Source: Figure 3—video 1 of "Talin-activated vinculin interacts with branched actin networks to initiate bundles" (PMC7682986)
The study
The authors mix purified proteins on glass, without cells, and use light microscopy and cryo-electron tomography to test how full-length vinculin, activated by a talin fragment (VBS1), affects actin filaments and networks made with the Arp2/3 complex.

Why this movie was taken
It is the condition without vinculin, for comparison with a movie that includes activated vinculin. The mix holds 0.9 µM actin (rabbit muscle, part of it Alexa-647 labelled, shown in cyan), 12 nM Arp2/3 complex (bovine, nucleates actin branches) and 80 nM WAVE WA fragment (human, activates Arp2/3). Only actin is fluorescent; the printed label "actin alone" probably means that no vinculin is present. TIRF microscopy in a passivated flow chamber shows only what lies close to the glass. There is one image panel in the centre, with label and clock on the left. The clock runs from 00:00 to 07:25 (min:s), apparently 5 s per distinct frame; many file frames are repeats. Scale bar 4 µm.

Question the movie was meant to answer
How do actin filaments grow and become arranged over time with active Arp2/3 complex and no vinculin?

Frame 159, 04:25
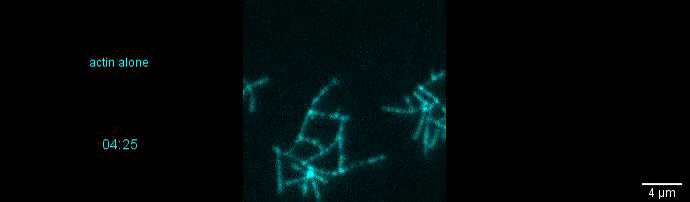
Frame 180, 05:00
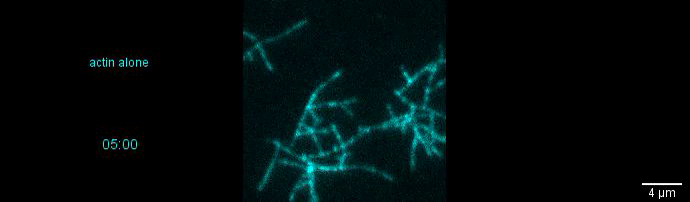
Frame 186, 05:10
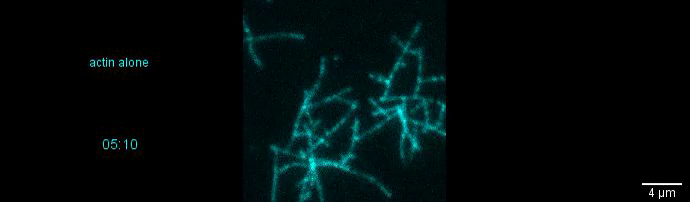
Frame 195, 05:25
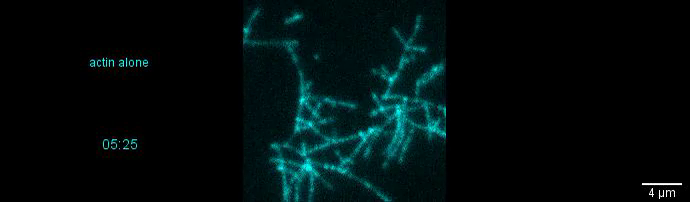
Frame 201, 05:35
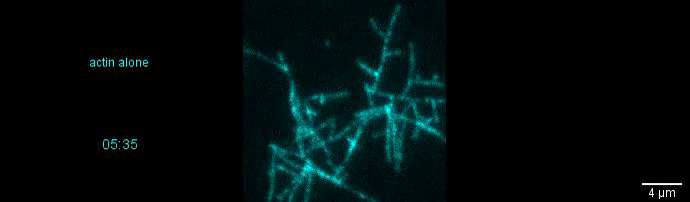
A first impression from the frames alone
Two network cores stop approaching at about 10 µm and then drift together, although individual contacts last only seconds. Seen: rough positions from the contact sheets put the cores about 13–14 µm apart at 04:25 and 11 µm at 05:05. From about 05:35 to 06:45 the separation stays near 10–10.5 µm. Before contact the first hub hardly moves while the neighbour comes toward it. Afterward both cores shift slowly in the same direction. Inference: interpenetrating arms may couple or cage the networks sterically, and growing barbed ends may prop them apart, giving collective mechanics without a crosslinker. The notes treat contacts one by one and do not describe this coupling. Shared flow, stage drift or attachment to the glass could also explain it.

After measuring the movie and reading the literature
Colliding actin networks slow but do not lock
In the one pair that can be tracked, two branched actin networks stop closing quickly once their arms overlap, but one keeps sliding around the other and their step-by-step movements are not measurably linked, so they are not seen to move as one body.

In this vinculin-free control, two Arp2/3-branched actin networks grow on passivated glass and run into each other. The first reader proposed that their cores stop about 10 µm apart and then drift as one body. There is one pair, no fixed mark, and no experiment with growth stopped, so any cause stays untested. What tracking can settle is whether the pair locks. It does not visibly do so.

The approach does slow. Core separation falls from 14.4 µm at 4:15 to 10.4 µm at 5:10, then stays between 9.5 and 10.7 µm to 6:50. The closing rate drops from 4.0 to 0.6 µm per minute. The best breakpoint is 5:20, and a block permutation gives p = 0.03 with windows chosen after the fact. The arms begin to overlap just before this.

A nearly constant distance is not a locked pair. During the plateau the line joining the cores turns by about 12 degrees, and the right network slides left at 2.25 µm per minute against 0.78 for the left hub. Head-on relative motion gives way to sideways motion. Step-to-step movements of the two hubs are uncorrelated, while landmarks within one network are weakly correlated. The first hub was not still before contact either: it moved about 2.8 µm net between 3:10 and 4:15.

Some measurements lean the other way. After overlap the left hub moves away from the advancing neighbour, having earlier moved toward it, as a weak push would give. The right core's own jitter does not shrink, so slowing with size cannot be the whole story. Correlation was high before contact in one axis, which shows how noisy that test is.

The other movies give no repeat: 0 of 3 opened. With vinculin, one pair keeps a constant separation from before its arms meet. At a BSA spot, a hub is nearly still before and after a neighbour grows into it.

The likeliest account is two separately drifting networks, near the glass in 0.4% methylcellulose, hindered by overlapping arms and partly by growth. Figure 3C shows the same pair at 4:00 and 6:35 as a no-bundling control, and the caption notes branch entanglement, without measuring motion. Entanglement-based arrest of growing actin is already described. Collective drift is not supported; weak coupling is not excluded.

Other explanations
(1) Entangled networks coupled into one collectively moving body (first reader), about 12%. For: near-flat separation; both hubs move the same way, also along the line between cores, as a weak push would give. Against: right core about three times faster, line turns, no positive step correlation at 5-15 s. Weak or slow coupling cannot be excluded with 13-17 steps.
(2) Growing barbed ends prop the networks apart, about 8%. For: +0.6 µm/min radial speed at 5:35-6:00. Against: -2.1 µm/min at 6:00-6:25; no force or growth-stop test.
(3) Shared flow or stage drift supplying the common leftward part, with a chance change of each network's drift, about 15%. For: the left hub already moved about 2 µm left from 3:10 to 4:15 without contact; no fixed mark in the movie. Against: cannot by itself produce relative motion, and the change comes at overlap.
(4) First hub stuck to glass, about 5%. For: smaller steps before contact; a hub at a BSA spot is nearly still. Against: it still moves about 0.4 µm per 5 s and drifts.

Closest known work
PMC7682986 (source, opened): same movie; reports entanglement without bundling, not the motion. PMC5187503 (opened) is the nearest: growing filaments diffuse more slowly and block each other until kinetically arrested, and it cites evidence that entanglement traps actin networks without crosslinkers. Same: growth plus steric blocking. Differs: theory and simulation of unbranched bundling rods, not two Arp2/3 networks. PMC2443286 (opened): methylcellulose slows diffusion and above 0.2% bundles 9.5 µM actin, so a mix with 0.4% is not strictly free of attraction; bulk rheology. PMC8879693 (abstract only): reptation in entangled versus crosslinked F-actin. Left as new: only the single trajectory of one pair, head-on closing replaced by sideways motion.

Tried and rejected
Flat separation as proof of locking: rejected, the vector keeps changing. Step correlation as proof of coupling: none at 5-15 s, but same-network controls are only modestly correlated and pre-contact values are high by chance or shared drift, so power is low. Simple size-dependent slowing of both networks: weakened, the right core's detrended mobility did not fall. First tracking before 4:15 left the left hub; the re-seeded track agrees with the visible hub, less clearly at 3:20 and 3:50-4:10. Corner landmark slid after about 6:10 and was not used later. First BSA-spot track was seeded wrongly, discarded and redone. Fast closing of -5.9 µm/min at 4:45-5:10 spans first arm contact and could suggest attraction; the left hub alone moved 1.76 µm rms in 25 s before contact, so chance is enough.

